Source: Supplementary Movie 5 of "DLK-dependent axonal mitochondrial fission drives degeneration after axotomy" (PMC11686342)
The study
The authors cut single axons of human iPSC-derived glutamatergic neurons (i3Neurons) with a two-photon laser, film the axon, and test what mitochondria, calcium and stress signalling do in the injury response.

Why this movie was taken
It belongs to a test of the role of calcium. It is listed as neurons pretreated for one hour with BAPTA-AM, a cell-permeable calcium buffer; Movie 4 is the matching DMSO control. The frames carry no treatment label, so the treatment rests on the file listing and is not certain. Green is GFP targeted to mitochondria; the rest of the axon is not labelled. Single panel. The methods give five images before the cut and then about 5 min of imaging, one image every 5 s, so the cut should fall about 20 to 25 s into the movie. The printed clock runs from 00:00 to 05:20, read as min:sec although marked "sec". Scale bar 25 µm.

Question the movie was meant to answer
With calcium buffered, do the number, length or shape of axonal mitochondria change after the axon is cut, and if so when and where?

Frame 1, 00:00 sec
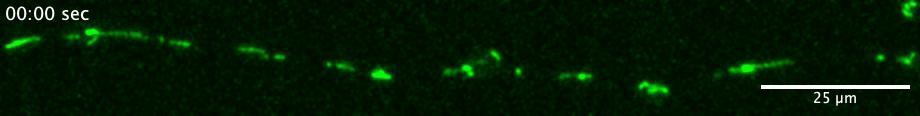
The axon of a human glutamatergic neuron runs through this field, seen only through its mitochondria, because GFP is targeted to them and the cytoplasm and membrane are unlabelled. In axons generally, mitochondria supply ATP and take up calcium. Kinesin and dynein carry some along microtubules while many stay docked, and their length reflects a balance between Drp1-driven fission and mitofusin/OPA1-driven fusion. Cutting an axon normally lets calcium flood in through the torn membrane, which can arrest transport, activate fission and open the permeability transition pore. BAPTA, if this is indeed the treated neuron, should blunt that rise in the cytosol, so the test is whether mitochondria still fragment or round up without it.

Before the cut, the axon holds about a dozen mitochondria or small clusters along roughly 150 µm, with empty stretches between them. Several are elongated: the one in the close-up is a smooth, unbroken rod about 6 µm long, and others appear to reach 10 µm or more, though end-to-end neighbours could merge at this resolution. Short, dot-like and kinked ones lie among them, so short mitochondria alone will not indicate injury. The network looks intact, but one frame cannot show motility, membrane potential or calcium.

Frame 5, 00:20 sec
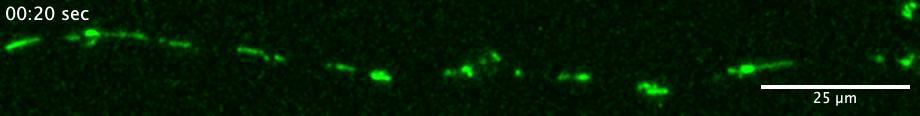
The axon's mitochondria hold their positions and shapes through these five images, which should be the baseline before the cut. None moves visibly along the axon or clearly divides or fuses, and no gap opens to mark a lesion. In axons generally, a mitochondrion carried by kinesin or dynein at around 0.5 µm/s would cover some 10 µm in 20 s, so this population is probably docked, for instance by syntaphilin on microtubules, or paused. That is common in neurons, and so short a window cannot show whether BAPTA affects transport.

The thin links within the longer mitochondria and a small dot near one end of the imaged stretch fade and recover between images, which is more likely noise or focus than fission or loss of the GFP. Calcium-driven fission after injury should therefore count only if new breaks persist, or if rods shorten and round up and stay that way.

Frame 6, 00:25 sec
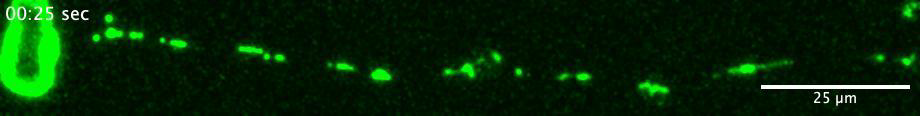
The laser has now cut the axon at one end of the imaged stretch, where the smooth rod-shaped mitochondrion lay. A saturated ring about 10 µm wide covers that spot, too bright and broad to be mitochondrial GFP. It is probably burnt, autofluorescent debris, so the rod's fate is hidden.

The mitochondria nearest the cut respond within one 5 s interval. The long string beside the lesion becomes separate round dots and short pieces, and its brightest part sits 3 to 4 µm farther from the cut, while the next mitochondrion, 25 µm from the centre of the lesion, stays in place but begins to shorten. That suggests recoil or a pressure push rather than motor transport. The breakup could be calcium-driven fission, which BAPTA might fail to stop beside a torn membrane, but mechanical rupture or rapid swelling fits equally well.

Mitochondria also brighten in the same interval: GFP signal about doubles out to 52 µm, rises 30 to 50% at 59 to 82 µm, and hardly changes beyond 90 µm. The jolted axon may have moved into focus, or the mitochondrial matrix may have become more alkaline, since GFP is pH-sensitive; the movie cannot tell which. Brighter pieces with dark gaps between them mean that the string's links were not lost to dimming. Farther along, rods keep their shapes, including the long-tailed one about 120 µm away.

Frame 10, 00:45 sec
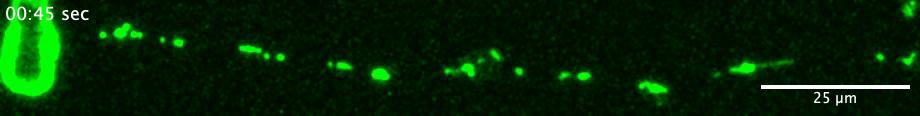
The injured axon's mitochondria stay fragmented beside the cut, and the tissue there is still relaxing. Over 20 s the nearest dots creep about 1 µm farther from the lesion, while the next piece barely moves, closing the space between them. One round, off-axis fragment travels about 3 µm, meets the largest fragment by 00:35 and slides along it, still a distinct lobe at 00:45, so this looks like overlap rather than fusion. Slow retraction of the torn end, pulling in a displaced membrane flap or branch, probably explains this better than motor transport.

None of the broken pieces rejoins, and the largest becomes more compact. The next mitochondrion, 25 µm from the centre of the lesion, shortens from nearly 3 to about 2 µm, mostly by 00:35, and loses its rod shape. It does so without moving and without shedding a visible piece, which could reflect swelling or contraction, with or without residual calcium entry. Farther along, rods and clusters largely hold their shape, so lasting change remains local. The saturated ring's persistence makes a short-lived cavitation bubble less likely than burnt debris.

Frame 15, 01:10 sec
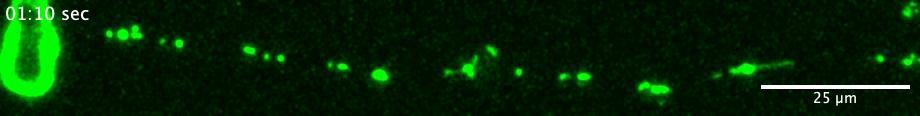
Mitochondrial rounding is now reaching farther along the cut axon. A rod 37 µm from the centre of the lesion, intact at 00:45, begins shortening by 00:55 and goes from nearly 4 to about 2 µm. Another rod, at 52 µm, shortens in the same 10 s or so, from about 2.7 to under 2 µm. No new fragment appears and the dots beside the 37 µm rod stay put, so both are probably rounding up or contracting rather than dividing or being transported.

The nearest mitochondria changed within 5 s and the one at 25 µm mostly by 00:35. That order suggests an injury signal spreading from the cut, perhaps residual calcium, other ion and water entry, or depolarisation. Yet the rods at 37 and 52 µm respond almost together, so the signal does not simply advance at a steady speed; each mitochondrion's own threshold may matter. A permeability transition would fit, but GFP shape alone cannot show it.

Beside the lesion, the outermost dot creeps another 1 µm toward its neighbours. The off-axis fragment leaves the largest piece and settles against the next pair, which supports overlap rather than fusion. The long-tailed mitochondrion about 120 µm away is unchanged.

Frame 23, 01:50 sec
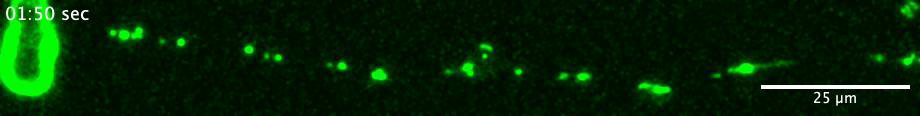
The injury response slows beside the cut, while rounding farther along the axon runs to completion. The rods 37 and 52 µm from the centre of the lesion shorten further and are near-spherical dots by about 01:35, with no new fragment, which favours rounding over division. The bright mitochondrion at 59 µm, oval and over 3 µm long before the cut, has drawn in to about 2.8 µm. Beside the lesion, the outermost fragment advances about 0.5 µm by 01:25 and then nearly stops, so most of the retraction is over.

About 75 µm away, a small mitochondrion moves back and forth beside a branched cluster. It stands apart at 01:15 to 01:20, touches the cluster again at 01:25 to 01:30, then steps about 1.4 µm away by 01:35. It was already a faint separate dot before the cut and in several later images, so this is movement of an existing organelle rather than fission. The neighbouring off-axis rod shifts about 1.5 µm and bends in the same 5 s. The joint jump suggests a local tug or brief motor-driven movement in a bend or branch, not necessarily injury. The long-tailed mitochondrion keeps its length.

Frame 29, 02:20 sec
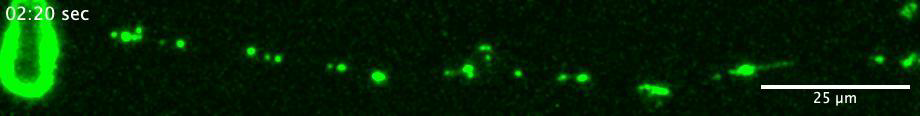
The injured axon has reached a near-plateau about two minutes after the cut, and the mitochondrial changes near it are neither reversing nor clearly spreading. The broken pieces beside the lesion stay separate, and the mitochondria 37 and 52 µm away remain dots. They also keep bright GFP, which argues against wholesale rupture, although swelling or lost membrane potential could go unseen.

The 37 µm mitochondrion shifts about 0.3 µm away from the cut between 02:05 and 02:15, while its two neighbours hold still. This could be slight local relaxation or loose tethering, but is too small to call transport. The oval at 59 µm continues a slow shortening, now to about 2.7 µm.

The small mitochondrion beside the branched cluster jiggles by about half a micrometre next to its off-axis neighbour without returning to the cluster, which fits loose confinement. The long-tailed mitochondrion about 120 µm away still keeps its length, although its thin tail is fading faster than the body, as it would if the tail were thinning or leaving focus. If calcium is buffered, the buffering has not prevented local fragmentation, but whether it limits the spread needs the DMSO control.

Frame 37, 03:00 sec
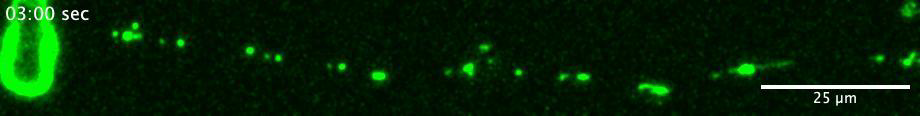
The axon is now about two and a half minutes past the cut. Near the lesion it stays on its plateau: the broken pieces do not refuse and the mitochondria 37 and 52 µm away remain dots. The bright one at 59 µm is still oval but shorter, about 2.5 µm against 3.3 µm before the cut.

Far along the axon a late change is beginning. The long-tailed mitochondrion about 120 µm from the lesion starts to lose the short arm on the side facing the cut from about 02:45, and its body goes from over 4 to about 3.5 µm long. The body itself keeps its brightness, so the arm is probably being drawn in rather than bleached. Its tail and the cluster near 105 µm remain elongated.

One movement occurs beside the lesion. The off-axis fragment shifts just under 1 µm between 02:45 and 02:55, partly back toward the cut, and is now more clearly separate. The other pieces hold nearly still, so a local tug or slip in a loose tether is likelier than renewed axonal recoil. About 75 µm away, the small mobile mitochondrion jiggles and dims, perhaps drifting out of focus.

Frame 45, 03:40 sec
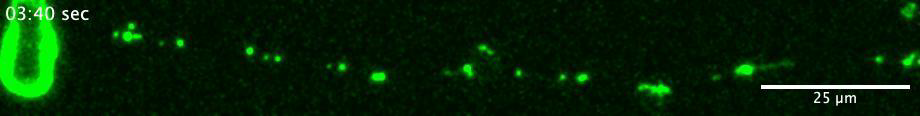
The long-tailed mitochondrion about 120 µm from the lesion is now rounding, more than two minutes after the mitochondria near the cut did. Its short arm fades to about half its earlier brightness and its end draws in by nearly 1 µm, while the body hardly dims, leaving a rounder body about 3 µm long with a thin tail still attached. This could be a slow arrival of the injury signal, with or without calcium, though a change unrelated to the cut cannot be excluded in a single axon.

Elsewhere the movements are small. About 75 µm away, the small mobile mitochondrion moves roughly 1.5 µm between 03:00 and 03:15 and reaches its off-axis neighbour. It stays against it through 03:40 without becoming a stable, smooth rod, so this is contact or overlap; fusion would need mixing of their contents, which GFP alone cannot show. Its earlier dimming therefore did not mean it was being lost.

Beside the cut, the off-axis fragment drifts about 0.7 µm back toward the lesion at around 0.02 µm/s, with its neighbours fixed, probably by slow membrane or tether creep rather than motor transport. The dots at 37 and 52 µm stay round and the one at 59 µm oval. The cluster near 105 µm looks lumpier, but its outline varies between images, so fission is unproven.

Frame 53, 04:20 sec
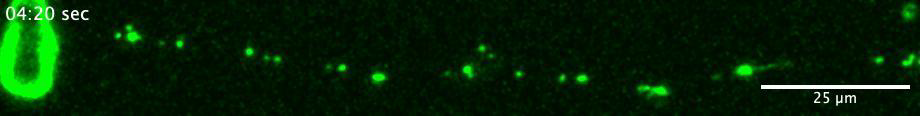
The cut axon slips a little beside the lesion almost four minutes after injury, while the distant long-tailed mitochondrion goes on rounding. Between 03:40 and about 04:00 the largest fragment moves roughly 0.8 µm away from the cut, closing onto the short piece beside it, and the outermost dot follows by about 0.4 µm. Both then stop, while the next mitochondrion holds still. Slow settling of the torn end probably explains this. The more compact outline looks like overlap; fusion cannot be shown with one label.

About 120 µm away, the arm of the long-tailed mitochondrion falls to about a quarter of its earlier brightness and its body is now nearly round and under 3 µm long. The thin tail persists but is about half as bright as at the start. So rounding did reach this far, late and incompletely.

About 75 µm away, the small mitochondrion touching the off-axis one resolves again as a separate dot by 03:55, with a clearer gap by 04:20, which supports contact without lasting fusion. The dots at 37 and 52 µm stay round and the one at 59 µm oval. The cluster near 105 µm varies between images but keeps its length.

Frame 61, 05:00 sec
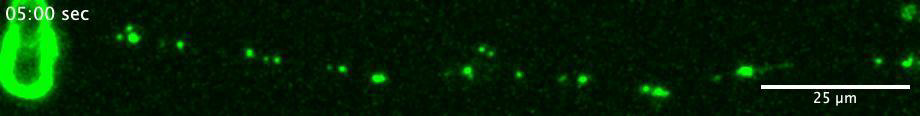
The torn end has settled more than four and a half minutes after the cut, while a distant cluster still changes. The pieces beside the lesion hold their places to within about 0.2 µm, separate and without refusing. A faint haze crossing the centre of the lesion by 05:00 is probably shifting debris, not evidence of resealing or regrowth.

About 105 µm away, the cluster looks two-lobed from about 04:30 to 04:45 on, its fainter arm gathering into a rounder lobe and the link between the lobes weakening to about half the lobe's brightness. The lobes still touch, so this could be contraction, early constriction or a change in focus, but not proven fission. With the long-tailed mitochondrion at 120 µm, whose body is now round beside a faint tail, it makes two distant organelles that have changed late.

About 75 µm away, the small mitochondrion comes within about 1.3 µm of its off-axis neighbour at 04:55 and is clearly apart again at 05:00. This fits loose tethering and contact without lasting fusion. The dots at 37 and 52 µm and the oval at 59 µm keep their shapes.

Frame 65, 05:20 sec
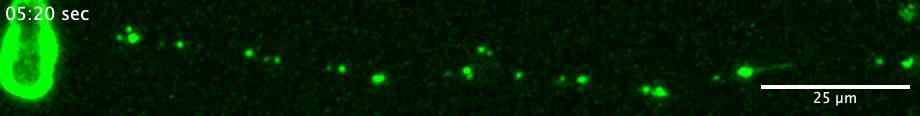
The cut axon ends the movie about five minutes after injury without recovery. The broken mitochondria beside the lesion stay separate, those at 37 and 52 µm remain dots and the one at 59 µm remains a shortened oval. The haze spreading within the lesion is most likely shifting burnt debris, and GFP cannot report membrane resealing.

About 75 µm away, the small mitochondrion moves out to about 2 µm from its off-axis neighbour at 05:05, then back to about 1.5 µm, still tethered and unfused. The cluster about 105 µm away keeps its two touching lobes through 05:20, so the shape is more than flicker, but division is unproven. The long-tailed mitochondrion at 120 µm keeps a thin tail on a now round body.

Overall, mitochondria broke up or rounded out to about 52 µm, mostly in the first 75 s after the cut. Beyond that the change was slower, later and incomplete: slow shortening at 59 µm, rounding of the body at 120 µm from about 02:45, and lobing at 105 µm from about 04:30. If BAPTA was present, it did not prevent the local damage. A delayed and weakened response farther away would fit buffered calcium, but only comparison with DMSO axons can test that.

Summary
Axonal mitochondria supply ATP and take up calcium, and their shape reflects fission, fusion and matrix volume. Cutting an axon normally lets calcium in, which can drive fission or swelling. In cut chick sensory axons, blocking calcium uptake by mitochondria prevented their shortening (PMC8209475). Here, many elongated mitochondria held still until the cut at 00:25. Within 5 s, those beside the lesion broke into dots and were displaced away from it, and GFP roughly doubled in mitochondria out to 52 µm, from refocusing or a change in matrix pH. A mitochondrion 25 µm from the centre of the cut shortened mostly by 00:35; rods at 37 and 52 µm rounded together, starting near 00:55 and ending near 01:35. After the first jolt the torn end crept 3.5–4 µm farther away, mostly by 01:50, with a late slip near 04:00.

Farther out, change was slower and partial. The oval at 59 µm shortened gradually from 3.3 to 2.2 µm. The long-tailed mitochondrion near 120 µm lost its short arm and its body rounded between about 02:45 and 04:20, leaving a thin, fading tail. The cluster near 105 µm became two-lobed from about 04:30. No sustained transport or recovery appeared.

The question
Yes, the mitochondria changed, but the movie alone answers only partly. Length and shape changed most clearly: rods out to 52 µm at 00:00 are dots or short pieces by about 01:35 and remain so at 05:20. Separate pieces increased beside the cut, but faint links and overlap prevent a reliable count. The pair near 92 µm was already two bodies with a weak link, so it is not a clear fission. In the DMSO movie, mitochondria along most of the imaged axon, including beyond 100 µm, are shortened or beaded by about 01:50, whereas here the 105 and 120 µm organelles were still elongated then. That fits buffering that slows and weakens the spread without abolishing local fragmentation or rounding. A second DMSO axon, however, still has a rod over 100 µm away at 01:50, which shortens later, so the difference rests on single axons and needs repeats. Bleaching and focus could exaggerate lost links, the treatment is known only from the file listing, and only one side of the lesion is seen.

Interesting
First, the torn end retracts while the mitochondrion 25 µm away stays fixed. The axon may be anchored there by adhesion or cytoskeleton. The displacement is clear, the cause a guess; labelling membrane and microtubules, or changing substrate adhesion, would test it.

Second, the rods at 37 and 52 µm shorten into dots together, without shedding a visible fragment, suggesting rounding or swelling rather than division. I am moderately confident of this. Their near-simultaneous change argues against a front moving at one steady speed. Matrix and outer-membrane labels with a potential dye, with and without cyclosporin A or Drp1 loss, would separate these routes.

Third, the late rounding at 120 µm may follow slow calcium. In the paper's calcium movies, the signal in the DMSO neurons rises along more than 130 µm within one 5 s image; in the BAPTA neurons it rises at once near the cut, peaks near 50 µm after about two minutes, and rises clearly beyond 100 µm only toward five minutes. The mitochondrial delay here is similar, but these are different axons and the link is a guess. Imaging calcium and mitochondria in the same axon, with uncut axons imaged equally long, would test it.

